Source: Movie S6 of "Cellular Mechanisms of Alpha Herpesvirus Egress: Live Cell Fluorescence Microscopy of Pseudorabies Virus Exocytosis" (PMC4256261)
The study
The authors film pseudorabies virus particles leaving living PK15 cells (pig kidney epithelial line), using TIRF microscopy, which shows only fluorescence close to the coverslip, at the adherent underside of the cell. They also image tagged cellular proteins alongside the virus.

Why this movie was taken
It looks at the plasma membrane sites of viral exocytosis. Cells were transduced with an adenovirus vector expressing mRFP-LL5β (red; part of a complex that anchors microtubules to the plasma membrane), then infected with PRV 486 and imaged 4.5-5 h after infection. PRV 486 carries gM-pHluorin (green), a viral envelope glycoprotein with a pH-sensitive GFP: dim in acidic compartments, bright at neutral pH, such as in the outside medium. Capsids are not labelled in this virus. Single panel, two-colour overlay, 101 frames, a small cropped field of 100 by 100 pixels. No clock or scale bar is printed; the frame interval for this clip is not given.

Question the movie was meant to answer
Where and when does the green signal change, and how do such changes relate in position to the red LL5β signal?

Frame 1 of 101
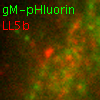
The adherent underside of a pig kidney cell, about five hours into pseudorabies infection, is where new virions leave. In the accepted route, capsids acquire their envelope by budding into trans-Golgi or endosome-derived vesicles, which carry each virion along microtubules to the plasma membrane and fuse with it. gM-pHluorin faces the vesicle's acidic lumen and stays dim; fusion opens the lumen to neutral medium, so an abrupt, local brightening should mark exocytosis. LL5β, held at the membrane by PIP3 and laminin-bound integrins, recruits CLASPs that capture microtubule plus ends. In other cells, such patches are preferred sites for constitutive secretion, and the movie asks whether virus uses them too.

At this moment LL5β is already clustered at the cortex: one strong, compact patch and many weaker ones across the better-labelled part of the footprint. gM-pHluorin is mostly a low haze with a few faint puncta, probably gM already in the plasma membrane plus particles released earlier or incompletely quenched vesicles. No punctum stands out as a fresh fusion, and the strongest LL5β patch carries no obvious gM signal. The sparsely labelled side may be thin or loosely attached margin, or lie beyond the cell. With capsids unlabelled, gM alone cannot distinguish virions from capsid-free carriers.

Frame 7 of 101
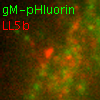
No virion release is visible over this interval: gM-pHluorin nowhere shows the abrupt local brightening expected when a vesicle lumen opens to the medium. The faint gM puncta stay where they were and keep roughly the same brightness, including the pair on the sparsely labelled side and those along the lower margin of the footprint. That immobility makes vesicles travelling on microtubules a less likely explanation for them, and fits particles already released but trapped under the cell, or gM clustered in the membrane. Docked, partly quenched carriers remain possible.

The strongest LL5β patch holds its position and compact form, as expected of a scaffold anchored to the cortex, and still carries no distinct gM spot. Most weaker patches persist, but one new LL5β punctum gathers at the far upper edge of the footprint from about frame 5 or 6, where there was none at the start. LL5β can therefore assemble at a minor cortical site within a few frames, and here it does so without gM. One gM-rich spot sits beside a smaller LL5β patch, but it was there at the start, so this proximity says nothing yet about where fusion occurs.

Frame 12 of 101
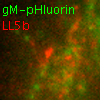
The infected cell still releases no detectable virion: no gM-pHluorin spot flashes on, either at LL5β patches or away from them. The clearer gM spots near the lower margin and on the sparsely labelled side stay put. The fainter outer member of that pair is now harder to see, but it is too close to background to tell bleaching from gM dispersing or leaving the evanescent field.

The LL5β scaffold is remodelling while its main sites persist. The punctum that gathered at the far upper edge peaks around frame 10 and then starts to fade, so LL5β held that site for only about six frames and brought no detectable fusion there. The strongest patch is still anchored, with a slightly altered outline, and the smaller patch beside the gM-rich area has become more elongated. Below the strongest patch, diffuse gM signal has drawn into a faint streak alongside weak LL5β. With no bright point in it, the streak looks more like membrane or cortex shifting, perhaps a fold or adhesion edge, than a vesicle fusing. A tubular carrier is possible, but microtubules are not labelled here.

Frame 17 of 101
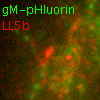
The cell still shows no clear-cut virion release, but gM has become more concentrated at one place, near the far upper edge of the well-labelled footprint. A gM-pHluorin spot already present there strengthens by roughly half from about frame 13. The movie is smoothed over time, each frame keeping about 80% of the previous one, so the drawn-out gain does not by itself argue against a sudden change. The gain is only about as large as other fluctuations in the field, so a weak fusion, gM clustering, or a released particle settling closer to the coverslip all remain possible. No strong LL5β patch lies under the spot.

Elsewhere, the brighter gM spot on the lower margin stays fixed, while its neighbour has blurred, perhaps by spreading or lifting slightly out of the evanescent field. LL5β's strongest patch remains anchored and has a smoother, more elongated outline. The patch beside the gM-rich area has become rounder again, so its earlier elongation was probably a passing fluctuation and not sustained remodelling. Neither patch gains gM.

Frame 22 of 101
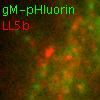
The infected cell again releases no detectable virion: no gM-pHluorin spot brightens abruptly, over LL5β or elsewhere. The gM spot that sharpened at the far upper edge is still there at similar brightness. Its persistence argues against passing noise and fits a particle or gM cluster held close to the coverslip, though it cannot exclude a virion that was released weakly and stayed attached. The lower-margin gM spot also stays put but ends slightly fainter and more diffuse, too small a change to separate bleaching from loss of contact.

LL5β shows only minor exchange on a stable scaffold. The strongest patch keeps its place while its outline becomes more notched, and the patch beside the gM-rich area looks a little thinner. A weak LL5β punctum in the lower footprint becomes easier to pick out over the last few frames, possibly a small cluster gathering at the cortex, but it remains near background. None of these sites gains gM.

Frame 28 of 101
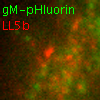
Virion release remains undetected: no gM-pHluorin spot brightens abruptly. Instead, the diffuse gM between two small LL5β clusters in the middle of the footprint gradually thins out, while a faint gM punctum stays discernible just beyond the upper cluster. The gM signal across the field drifts down slightly over the same frames, so part of this loss is general. With no preceding flash, it fits modest bleaching, gM spreading in the membrane, or carriers drifting out of the evanescent field better than the aftermath of a fusion. The small punctum is too close to background to call a newly arrived particle.

The lower-margin gM spot stays at the same place but does not regain the brightness it had around frame 17, so its dimming persists for now. The upper-edge spot also persists, slightly softer.

LL5β's strongest patch stays anchored with only small outline changes and still gains no gM. The upper of the two small clusters weakens slightly, perhaps through LL5β exchange at the cortex, while its neighbour persists. So far, stable LL5β scaffolding alone is not accompanied by detectable exocytosis.

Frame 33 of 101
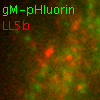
The infected cell still releases no detectable virion: no gM-pHluorin spot brightens abruptly, and the strongest LL5β patch remains anchored without gaining gM. The isolated gM spot on the sparsely labelled side looks slightly clearer without moving, but the gain is no larger than its ordinary flicker, so it reports nothing more than a particle or gM cluster held in place. The lower-margin and upper-edge gM spots also persist.

The weaker LL5β sites keep fluctuating around the stable patch. The small LL5β cluster just below it loses its compact look and merges into a faint oblique streak, while the LL5β mixed with gM deeper in the footprint becomes a little more diffuse. LL5β probably exchanges or shifts more readily at these minor sites than at the main patch, although slight height changes of the membrane could produce the same effect. Neither change is accompanied by a gM flash.

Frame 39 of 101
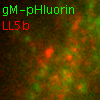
The infected cell still shows no detectable virion release, as no gM-pHluorin spot flashes on. The main change is in LL5β. The lower of the two small clusters in the middle of the footprint condenses from an irregular patch into a compact, rounder punctum, and the upper one also sharpens, so its earlier weakening was reversible. LL5β is probably gathering or rearranging locally on cortical sites that themselves stay put, although closer membrane contact could sharpen the signal too. The gM between and beside the two clusters remains diffuse, so this condensation is not accompanied by fusion.

The strongest LL5β patch stays anchored and keeps its extent and total signal, with only its outline shifting toward a tapered lower end, while the faint streak below it loses definition. The patch near the upper margin stretches into a thinner band.

The isolated gM spot on the sparsely labelled side stays at about the same level without moving, as expected of a held particle. The lower-margin gM spot also persists, slightly softer.

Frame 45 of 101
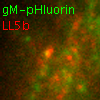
The infected cell now shows its first strong candidate for virion release, and it lies at the strongest LL5β patch. gM-pHluorin, absent there until now, begins to rise at frame 40 on the flank facing the sparsely labelled side, then climbs to a compact spot that is brightest at the end. LL5β stays anchored beneath and beside it with unchanged signal, so gM has been added at an existing site.

The likeliest explanation is a gM-carrying vesicle opening to the medium, its lumen neutralising while the particle stays put. The climb looks slow mainly because each frame of this clip carries over about 80% of the one before. Allowing for that, most of the gain so far falls in frames 40 to 42. That is nearly sudden, though still slower than a single-frame step, so a briefly narrow fusion pore or a carrier settling toward the membrane as it opens remains possible. Known PRV and HSV-1 particle releases appear within 90 ms [PMC10883806]. No incoming carrier is visible, as expected if acid keeps it dim. Microtubule capture by LL5β could deliver carriers here, but one event cannot establish that preference.

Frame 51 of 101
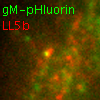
The candidate virion release at the strongest LL5β patch strengthens: gM-pHluorin keeps rising on the same flank, more slowly toward the end, and is now the brightest gM spot in the field. Part of this climb is the clip's temporal smoothing catching up with the earlier, faster rise; the underlying gain in this interval is small. The spot stays compact and barely moves, with no visible halo. If a vesicle has fused, most of its detectable gM therefore seems to have stayed in a particle held under the cell, not spread into the plasma membrane. A persistent, neutralised virion fits this well, although a capsid-free particle or a gM cluster would look similar.

As gM grows, its centre stands out at the outer edge of the LL5β patch, so the two overlap but are not concentric. LL5β itself remains anchored at full extent and signal, with no sign of dispersal when gM arrives. Elsewhere, a two-lobed LL5β cluster lower in the footprint merges into one, without gaining gM.

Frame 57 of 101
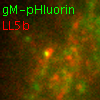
The candidate released particle stays in place at the outer edge of the strongest LL5β patch. Its gM-pHluorin gains a little more until about frames 54-55 and then holds to within about a tenth, with its brightest point at the display limit, so small later changes there are hard to judge. The spot remains compact, with no spreading rim and no sideways drift. That persistence argues against a kiss-and-run opening followed by re-acidification, and against gM freely diffusing into the plasma membrane. It fits a virion held in neutral medium between cell and coverslip, though a stably docked, neutralised carrier or gM cluster would look much the same.

LL5β keeps its anchored position beside the particle, with only a small change in outline, so the scaffold apparently outlasts the event. Near the upper of the two small mid-footprint clusters, diffuse gM becomes slightly stronger over the last few frames. This haze has no compact centre and is near the noise, so it is probably membrane gM or height fluctuation, not a second fusion.

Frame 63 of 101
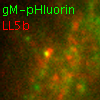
The particle at the strongest LL5β patch is still held in place, and the cell adds no second candidate release. Its gM-pHluorin stays compact and about equally bright throughout, on the same outer edge of the patch. A steady signal after a one-way rise suggests gM remains at neutral pH and tethered, as expected of a virion trapped between cell and coverslip. It makes a brief approach to the coverslip less likely as the cause of the rise, though a lasting one remains possible.

LL5β keeps its main patch beside the particle, so the site shows no sign of being dismantled after the event. Just below, a small LL5β punctum loses its compact shape and blends into a broader streak, probably minor exchange or a shift in membrane height. The gM haze near the upper mid-footprint cluster does not build further, supporting fluctuation over fusion there. The lower-margin gM spot sharpens again in place, as it has before.

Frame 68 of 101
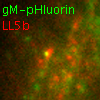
LL5β regathers at a minor cortical site just below the main patch, while the cell adds no clear second candidate release. The broad streak there stays diffuse until about frame 65. Its upper end then condenses into a distinct punctum, clearest at frame 68. This reverses the loss of compactness in the previous interval, so the site was probably never dismantled; LL5β may exchange on and off a persisting anchor. Closer membrane contact could sharpen it too, although the neighbouring gM haze does not brighten in step. No gM flash accompanies the condensation, so gathering LL5β is not by itself enough to bring a detectable fusion.

The particle at the strongest LL5β patch keeps its compact gM-pHluorin signal on the same edge, with no spread or departure, still consistent with a neutralised virion held under the cell. LL5β beside it also persists. Deeper in the footprint, a gM clump that was already there strengthens from about frame 67 beside weak LL5β. The gain is modest and no larger than other fluctuations in the field, so it could be gM arriving in the membrane or a change in contact with the coverslip.

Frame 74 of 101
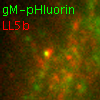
The particle at the edge of the main LL5β patch brightens a second time: from frame 71 its gM-pHluorin steps up by roughly a third and stays higher. It remains compact and does not shift noticeably. Another particle released at the same site would do this, as would more of the same particle's gM becoming neutral, or the particle moving closer to the coverslip. LL5β beside and beneath it does not rise in step, so a general change in membrane contact is unlikely. A repeat release at this LL5β-marked site is therefore possible but not shown, because two particles this close cannot be separated.

LL5β keeps turning over at minor sites while its main sites hold. Just below the compact mid-footprint cluster, weak LL5β gathers into a small punctum, clearest around frames 70-71, then thins by frame 74, while the compact cluster stays put. The punctum that regathered below the main patch also softens back into a streak. Neither site gains a gM spot. On the sparsely labelled side, a faint new gM punctum starts to show, too weak and slow to call a release.

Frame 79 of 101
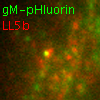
The strongest LL5β patch stays whole beside and beneath the particle, and the cell adds no further candidate release. The patch looks narrower next to the particle, but the bright gM overlaps it there and masks it: LL5β alone keeps its overall extent and signal, including under the gM spot. The scaffold therefore appears stable, and nothing here shows LL5β leaving the site after the likely release. The particle's gM-pHluorin stays compact, in place and at its new higher level, still consistent with a neutralised virion, or more than one, held under the cell.

The upper mid-footprint LL5β cluster condenses into a rounder punctum over several frames, as it has before, again without a gM flash. The lower compact cluster persists, and the streak below the main patch thins, consistent with continuing exchange at minor sites. The faint new gM punctum on the sparsely labelled side persists at low level, away from any LL5β cluster.

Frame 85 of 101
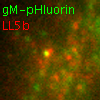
LL5β gathers at a minor site in the lower footprint, while the cell adds no further candidate release. The weak cluster there becomes stronger and more elongated without gaining a gM spot. LL5β is probably accumulating on a cortical anchor, though closer membrane contact could contribute. The streak below the main patch breaks into fainter pieces over the same period, so the minor sites are not changing in step, which makes a uniform focus shift unlikely.

At the main patch, LL5β keeps its extent beneath and beside the particle, although gM hides part of it. The particle's gM-pHluorin stays compact and in place, so both the scaffold and the held particle are stable. On the sparsely labelled side, the isolated gM spot dims a little while the newer faint punctum nearer the footprint becomes clearer. That gain is small, builds slowly and lies away from LL5β clusters, so it fits a particle or gM cluster settling under the cell better than a sudden release.

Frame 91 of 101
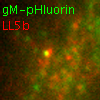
The cell gains a weak new gM spot in the gap between the held particle and the isolated spot on the sparsely labelled side. gM-pHluorin rises there at about frames 89-90 and by frame 91 forms a small fixed punctum. Because the clip is smoothed over time, this fits a nearly sudden change, so it is a possible second release, but far dimmer than the first. A fainter signal came and went at the same place around frames 61-69, so a particle settling closer to the coverslip is also possible. No LL5β cluster lies beneath it; the main patch is the nearest.

LL5β disperses from the lower-footprint site where it had just gathered, leaving a diffuse patch by frame 91, while the compact mid-footprint cluster stays in place. That contrast argues against a general focus change and suggests a short-lived cortical site, on which no gM spot appeared during gathering or loss. The streak below the main patch regains some LL5β, becoming two weak clumps. The main patch holds its extent, and the particle's gM stays compact, bright and fixed. The isolated gM spot persists at about the same level.

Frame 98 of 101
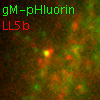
The cell abruptly gains gM-pHluorin at the upper mid-footprint LL5β cluster. Allowing for the clip's temporal smoothing, local gM about doubles in a single frame, at frame 96, beginning on the cluster's outer upper flank. By frame 98 it forms an irregular patch several times wider than the held particle, reaching toward the cluster's other flank. The sudden start makes fusion likely. The lack of a compact centre suggests gM released into the plasma membrane more than a held virion; in other PRV-infected cells, carriers of viral glycoprotein flash and their gM diffuses away, while particles stay punctate [PMC4959669; PMC10883806]. Several nearby fusions could also give a patch. Membrane settling closer to the coverslip is less likely, because LL5β in the cluster does not jump in step.

The particle at the main patch keeps its compact, bright gM signal, still consistent with a held, neutralised virion, and LL5β beneath and beside it keeps its extent. The weaker gM punctum on the sparsely labelled side of the particle also stays fixed and grows only slightly.

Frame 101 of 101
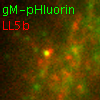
The gM gained at the upper mid-footprint LL5β cluster redistributes and does not settle into a compact spot. gM-pHluorin on the outer flank, where it began, falls back, while the flank facing the main patch stays bright until the last frame, when the whole patch weakens. This fits gM spreading in the plasma membrane after a fusion better than a held virion, although several small fusions or shifting membrane remain possible, and the movie ends too soon to see it clear. The LL5β cluster stays in place.

The particle at the main patch stays compact, bright and fixed, with LL5β still beneath and beside it. Across the movie, the strongest release candidate arose at the edge of a pre-existing LL5β patch that outlasted it, and the sudden diffuse gain also began beside an LL5β cluster. The weaker punctum that appeared near frame 90 had no LL5β beneath it. Local delivery by captured microtubules would fit the first two, but most LL5β clusters gained no gM spot, so LL5β alone does not appear sufficient, and so few events cannot establish a preference.

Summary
In the infected cell, gM-carrying vesicles are expected to reach the plasma membrane with acidic lumens. Fusion neutralises the lumen, so gM-pHluorin brightens. LL5β marks cortical sites that, in other cells, capture microtubules near secretion zones. Until frame 39 the cell shows only low gM haze and a few nearly fixed puncta, while LL5β holds one strong patch among fluctuating minor clusters. From frame 40, a compact gM spot rises at the outer edge of that patch, reaches a first plateau by about frames 54-55, steps up by roughly a third at frame 71, and stays fixed to frame 101. The likeliest reading is a released, neutralised particle held under the cell, perhaps joined by a second. LL5β was there beforehand and keeps its extent and signal throughout. A weaker gM punctum appears near frame 90 with no LL5β beneath it, and at frame 96 gM jumps at the upper mid-footprint LL5β cluster as a diffuse patch. The frame interval is not given, so no rates follow.

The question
The movie answers the question partly. The one strong, lasting gM gain begins at frame 40 and lies on the outer edge of the strongest LL5β patch, overlapping it off-centre. Frames 1 and 28 show the patch without a distinct gM spot; frames 51, 79 and 101 show the spot retained. LL5β was therefore in place before the likely exocytosis. The sudden diffuse gain at frame 96 also starts beside an existing LL5β cluster and probably is a fusion that spread gM into the membrane. The weaker gains, at the upper edge (about frame 13) and between particle and isolated spot (about frame 90), had no strong LL5β beneath them. The study this movie comes from is cited for herpesvirus exocytosis close to LL5β patches [PMC6605799], and for a largely uniform spread of exocytosis across the underside of PK15 cells [PMC10883806]. Few events cannot establish a preference, microtubules are not labelled, and without labelled capsids the particle could be capsid-free.

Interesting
First, the main gM rise looks slow but mostly is not. The clip is smoothed over time, each frame keeping about 80% of the one before; allowing for that, about three quarters of the first rise falls within three frames. A slower remainder runs to about frame 54, which could be pore widening or a particle settling. I am confident of the smoothing and the fast onset, but not of the cause of the tail. Unsmoothed frames, a pH-insensitive second tag and brief acidification of the medium would separate these: only exposed gM should dim promptly.

Second, gM behaves in two ways. At the main patch it stays compact, and at frame 96 it appears suddenly but spreads. Held particles and glycoprotein delivery to the membrane differ in this way in other PRV-infected cells [PMC4959669; PMC10883806]. The step at frame 71 might mean one LL5β site was used twice. Both steps are clear; what they carried is a guess. Labelled capsids would test it.

Third, the main LL5β patch persists while minor clusters come and go out of step, such as the upper-edge punctum of frames 6-10. The apparent narrowing beside the particle is gM overlapping LL5β in the overlay. Lasting sites might be better docking places, but this is a guess. Photobleaching recovery, labelled microtubules and many mapped fusions compared with randomised positions would test it.

